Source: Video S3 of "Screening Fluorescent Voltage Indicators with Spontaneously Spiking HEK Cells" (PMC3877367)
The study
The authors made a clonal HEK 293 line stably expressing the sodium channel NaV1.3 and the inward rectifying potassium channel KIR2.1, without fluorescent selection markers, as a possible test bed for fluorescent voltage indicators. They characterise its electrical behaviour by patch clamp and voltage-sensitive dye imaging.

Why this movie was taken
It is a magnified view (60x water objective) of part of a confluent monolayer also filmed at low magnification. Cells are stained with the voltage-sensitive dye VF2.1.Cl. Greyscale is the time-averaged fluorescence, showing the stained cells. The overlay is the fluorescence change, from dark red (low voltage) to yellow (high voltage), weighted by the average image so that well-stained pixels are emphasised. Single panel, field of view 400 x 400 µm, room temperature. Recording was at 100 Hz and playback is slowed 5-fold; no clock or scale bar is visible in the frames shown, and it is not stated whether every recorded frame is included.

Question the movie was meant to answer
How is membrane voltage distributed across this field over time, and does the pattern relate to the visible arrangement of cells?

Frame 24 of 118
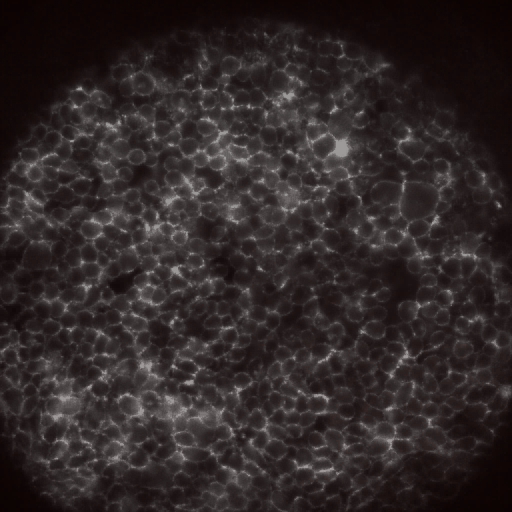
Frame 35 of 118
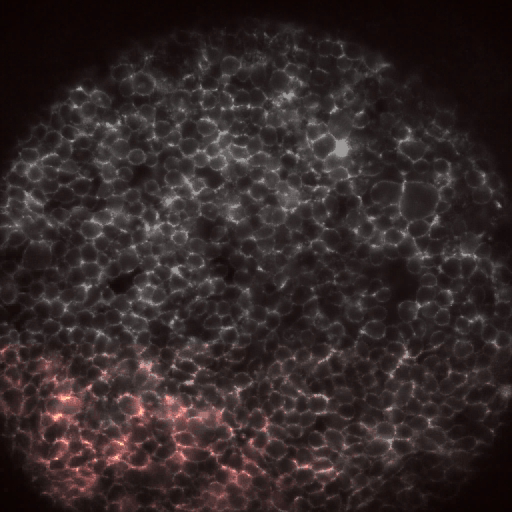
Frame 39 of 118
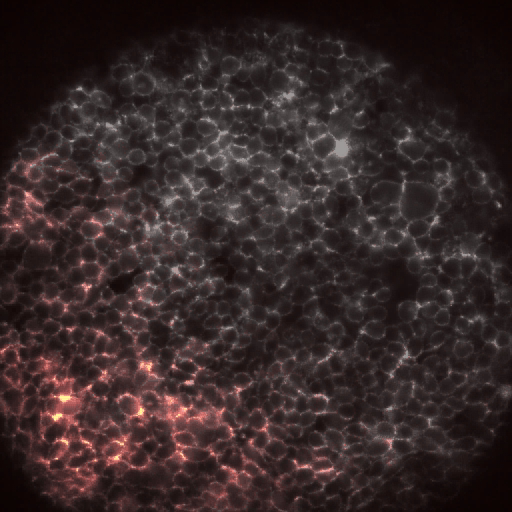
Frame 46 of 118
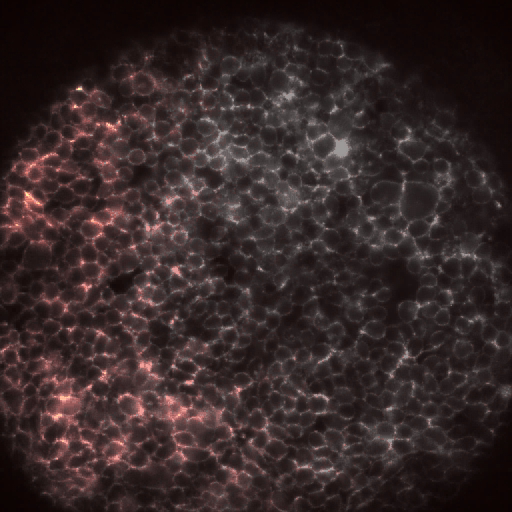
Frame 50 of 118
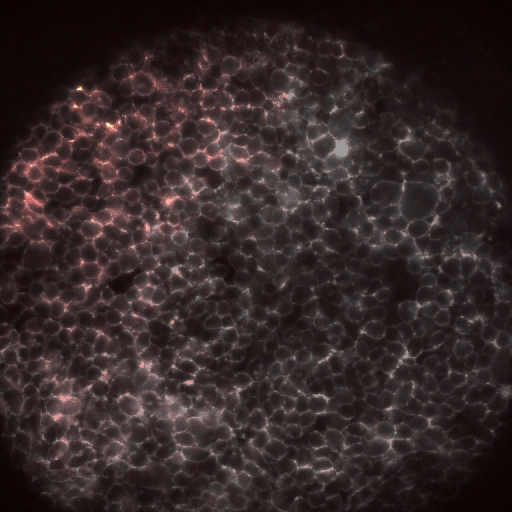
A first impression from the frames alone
Nearly the whole view goes quiet once per cycle, which a compact in-view spiral core should not allow. Seen: around frames 24-28 and again around 85-88 almost every visible cell is at low voltage. Only a trace remains at the outer edge of the band between the late-firing group and the entry flank. Established: a loop around a phase singularity contains every phase of the cycle, so some excited sector should normally be visible around an in-view spiral tip. Inference: the tip probably leaves the view or hides in the faint band for part of each cycle. The true core may be a long line of block running from the middle out past the edge, or the view may only catch a wave bending around its end. This qualifies my earlier reading of a single pivot in the middle.

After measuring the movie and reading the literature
Spiral's turning point may slip out of view
Once per turn the filmed patch of cells goes almost electrically silent, as small off-centre windows on two other spirals in the same paper can also do, probably because the wave's tip turns near or just beyond the dim lower-right edge.

What is not shown comes first: the wave's tip is never seen outside the view, and no raw data or wider simultaneous field exists to test that. 

The silence itself is real in 2 of 2 intervals of one movie. With every place scaled to its own range, no part of the well-lit dish exceeds half of its amplitude at frames 24-30, and the highest value at frames 26-28 is 0.29. The second interval is incomplete: a bottom-edge spot stays at 0.53-0.65, and counting the dim rim, 0.5-1.7% of the area remains above half. Brightness weighting and repeated frames do not explain it.

The reader reasoned that a spiral wholly in view should always leave something excited. The paper's other two spirals agree: centred windows of 200 um radius never fall silent (0 of 2). Shifted by 75 um, about the offset measured here, they do so in 7 of 16 direction tests; by 150 um, in 13 of 16. Thus a small off-centre window can make an ordinary spiral appear silent, though not in every direction, and S2 (4-8% of the cycle) matches the main movie (about 13-20%) less well than S4 (12-21%).

Rotation is real: large loops have a winding number of one, although some small loops give zero. Over 30 degrees at lower right, about 82 um, phase jumps 22 of 60 frames; the other 330 degrees take about 37. The last glow and first new rise share the lower edge. I infer that the tip turns near or beyond that edge (about 60%); a link hidden in the dim rim is the main rival (about 15%). Why the band does not conduct is untested.

A line of block is possible but weakly supported. Two peaks per turn occur in 92 of 517 tiles, yet the second hump's share jumps about threefold across a processing seam, and is often larger in dim pixels, which suggests leakage or stray light. Straight seams at one third and two thirds of the height, with no vertical counterpart, show that strips were treated differently; I infer processing not described in the Methods passages read. The computed singularity lies beside one seam and is no proof of a pivot.

The paper names the movie a spiral centre and says centres drift, without reporting the silence in what was read. Period and handedness differ between S3 and its stated parent S2. Line-shaped cores are known in HL1-6 cells (PMC6004038), and theory explains missing point singularities (PMC8494009). What remains new is small: a true observation with a mostly ordinary explanation.

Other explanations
A. Tip stays inside the view, its link hidden in the dim lower-right rim: about 15%. For: rim activity in cycle 2, 0.5-1.7% of area. Against: cycle 1 is at most 0.6%, close to noise.
B. Slow or electrotonic crossing straight through the band: about 10%. About 82 um would need 22 frames. The isochrone map shows a jump there, not a gradual sequence, but the seams and smoothing limit this.
C. Long fixed line of block well beyond the field: about 10%. It fits a band about 280 um long in view, but is not required by the control, and its outer end is not visible.
D. Processing artefact makes the silence: about 5%. Strips are handled differently, and small excited groups could be smoothed away, but all three strips go quiet, and the exact processing is unknown.

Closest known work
Nearest opened: PMC6004038 (passages). HL1-6 monolayers at cell resolution: re-entry cores are cell groups joined by thin lines of functional block; line cells give calcium transients at twice the rotation rate; larger core perimeter goes with slower rotation. Same: elongated core region. Different: cardiac line; mainly calcium for the doubled firing; no once-per-turn silence from an off-centre view.
PMC8494009 (passages): near block lines all phases need not meet at a point, and detected singularities sit on block lines. Different: simulations and rabbit hearts.
PMC5291544 (passages): excitable HEK293 sheets used for re-entry; no core imaging in what was read.
PMC9275727, PMC13705599 (not opened): phase-defect detection.
Left as new: only that a small window on a HEK spiral shows this silence, in one movie.

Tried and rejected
Display threshold and repeated frames as causes: rejected. First control with circular windows at a global threshold was ambiguous: minima near zero even when centred. Square windows in four directions gave quiet for 12-21% of the cycle at 150 um in 3 of 4 directions for both spirals; the finer test in 8 directions at the measured offset is weaker and is the one relied on.
Two humps per turn as evidence of block: downgraded. The ratio of second to first hump jumps across the y344 seam from 0.09 to 0.30 at x420 and from 0.07 to 0.27 at x460, and dim pixels often have a larger ratio than bright ones, as stray light or leakage would give. Low-rank strip test: largest misfit at y344 (0.254 upward, 0.132 downward), method not identified.

